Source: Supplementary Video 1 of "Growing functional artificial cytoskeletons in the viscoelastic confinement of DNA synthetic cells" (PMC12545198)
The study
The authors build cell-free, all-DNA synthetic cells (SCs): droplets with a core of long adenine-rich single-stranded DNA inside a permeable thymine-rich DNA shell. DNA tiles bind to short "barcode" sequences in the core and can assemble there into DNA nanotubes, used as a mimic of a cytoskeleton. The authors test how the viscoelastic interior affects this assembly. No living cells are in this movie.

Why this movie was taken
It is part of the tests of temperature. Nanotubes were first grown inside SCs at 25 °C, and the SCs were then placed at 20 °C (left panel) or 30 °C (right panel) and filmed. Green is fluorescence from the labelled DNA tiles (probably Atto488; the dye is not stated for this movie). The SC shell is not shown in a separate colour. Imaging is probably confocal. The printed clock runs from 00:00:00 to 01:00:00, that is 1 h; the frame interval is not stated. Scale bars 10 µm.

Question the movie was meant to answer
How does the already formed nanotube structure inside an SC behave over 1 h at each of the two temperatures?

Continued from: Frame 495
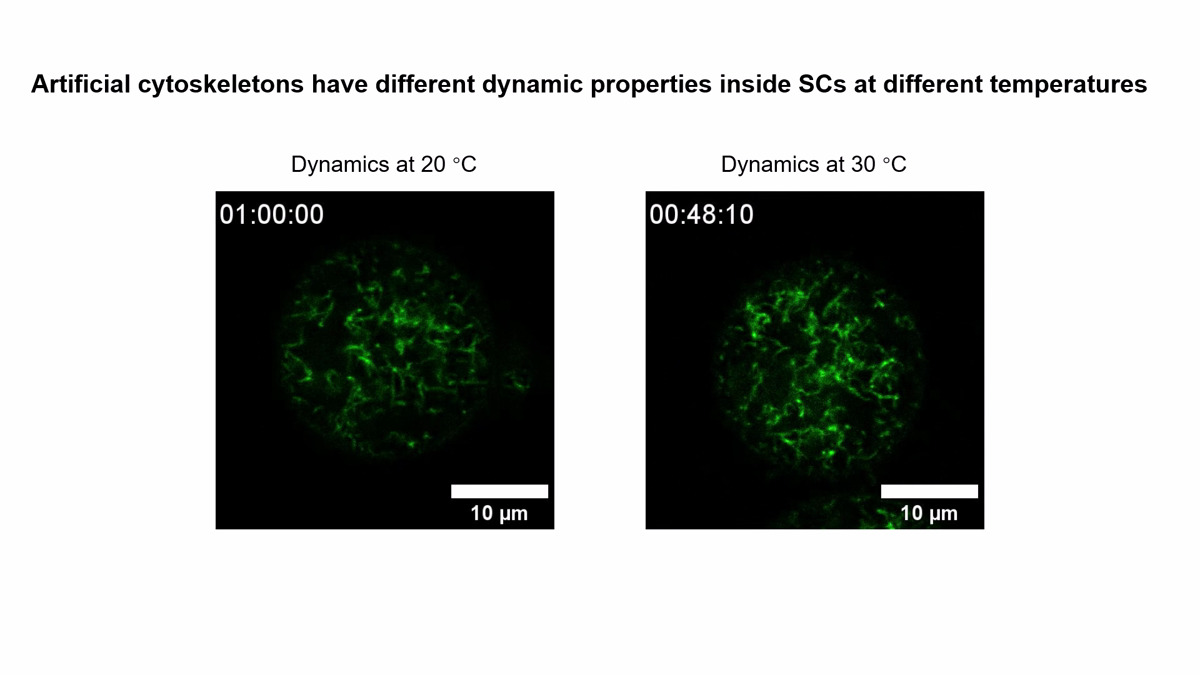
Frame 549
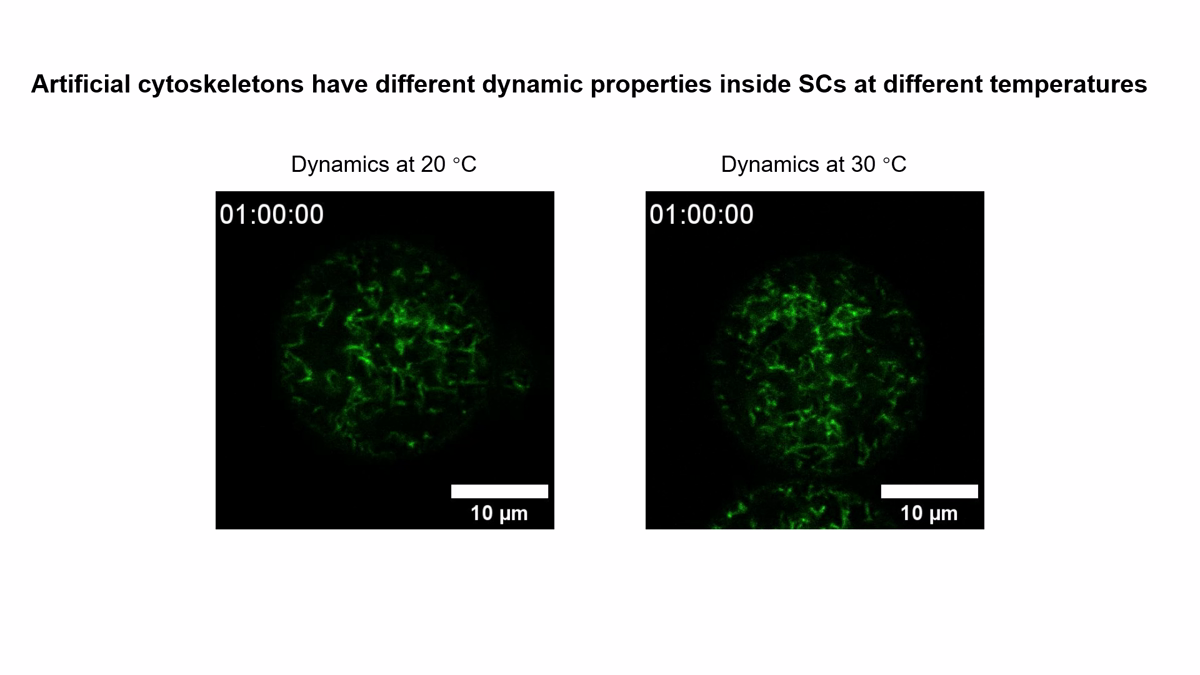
At 30 °C the nanotubes survive the full hour, still filling the core with bent, branched strands, so 5 °C of warming above the growth temperature did not visibly melt or collapse the network. Its coarse layout also persists: the dense upper cluster and the branch right of it at 52:05 give way to another pattern by 54:05–56:05, then something similar returns at 60:00, and that view still resembles time zero. Between these views, the long strand left of centre is lost, so finer parts probably bent, slid or broke.

The neighbouring cell's section fades at 55–57 min and regrows by 60:00, in step with the narrowing and widening of this cell, so both probably shifted together relative to the focal plane. Its drift into the field is a separate, slower movement.

Sticky-end bonds therefore probably hold well enough at both temperatures; tile nanotubes of another design, grown in droplets, disappeared only near 38 °C [PMC12120994]. In matched views the 30 °C label has dimmed by about a third since the first minutes, against about an eighth at 20 °C. Its clock advances in 5 s steps rather than 20 s, so this cell was probably imaged more often and bleached more, though some tile loss cannot be excluded. Faster strand motion in a softer core at 30 °C is plausible, but depth shifts and single cells leave it unmeasured here. The 20 °C cell remains held at 60 minutes.

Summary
These cell-free synthetic cells hold DNA tiles in a core of long DNA strands. The tiles join into nanotubes, which the core probably cages by entanglement, barcode binding or both. At time zero, both cells already contain bent, partly joined tubes.

At 20 °C, single strands bend, slide or leave the optical section within 20 s. The cell drifts by up to about 2 µm and carries the network with it: the dense mesh above the centre, the left-edge filament, the lower-left bundle and the tile-poor gap remain recognisable to 60:00. One bent tube below the centre can be followed from 9:00 to 25:40.

At 30 °C, tubes also fill the core throughout. The cell alternates about every 9–10 min between a wider view (about 23 µm) and a narrower one (about 22 µm) with different strands, and each view regains much of its own layout when it returns. Tubes would hardly dissolve and rebuild the same layout, so the optical section probably moves between depths of one lasting network. At 60:00 the upper cluster, upper-right branch and lower mesh still resemble time zero. Neither cell shows clear net growth, melting or collapse.

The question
The movie answers this partly. At both temperatures the formed network survives 1 h, with strands fluctuating locally and the coarse layout largely kept. The 20 °C cell shows this at 0:00, 7:00, 26:40 and 60:00; the 30 °C cell shows it at 0:00, 5:30, 28:45 and 60:00. The movie's title says the dynamics differ with temperature. When 30 °C views from similar depths are compared, their pattern is somewhat less well kept than at 20 °C over the same spans. Greater strand mobility in a warmer, softer core would give this, but so would an imperfect depth match and the stronger dimming, and each temperature has one main cell. Tube breakage and tile exchange were not measured. Survival is clear; the difference in dynamics is not.

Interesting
First, the 30 °C pattern recurs every 9.4 min on average. A neighbour fades and brightens in step, and the narrow view is not a shrunken copy of the wide one, so a focus shift, perhaps from cyclic heating, is much likelier than swelling of the core. I am fairly sure of the recurrence, less sure of its cause. Logging temperature while imaging full depth, with fixed beads as a reference, would test it.

Second, the tile-labelled cluster outside the 20 °C cell moves with the cell, by about 1.5–1.8 µm by 26:40, and shares its sideways return afterwards. It may be attached to the shell, perhaps by tubes or core strands crossing it. I am fairly sure of the shared motion, unsure of attachment. Labelling shell and core, or applying gentle flow, would test it.

Third, the label dims by about a third in matched 30 °C views but only about an eighth at 20 °C. The 30 °C clock advances in 5 s steps and the 20 °C clock in 20 s steps, so more frequent imaging and bleaching could explain this without tile loss. The neighbour that drifts in at about 47 min is similar in brightness to the main cell at 60:00, so it does not settle the matter. An unexposed control at 30 °C would.

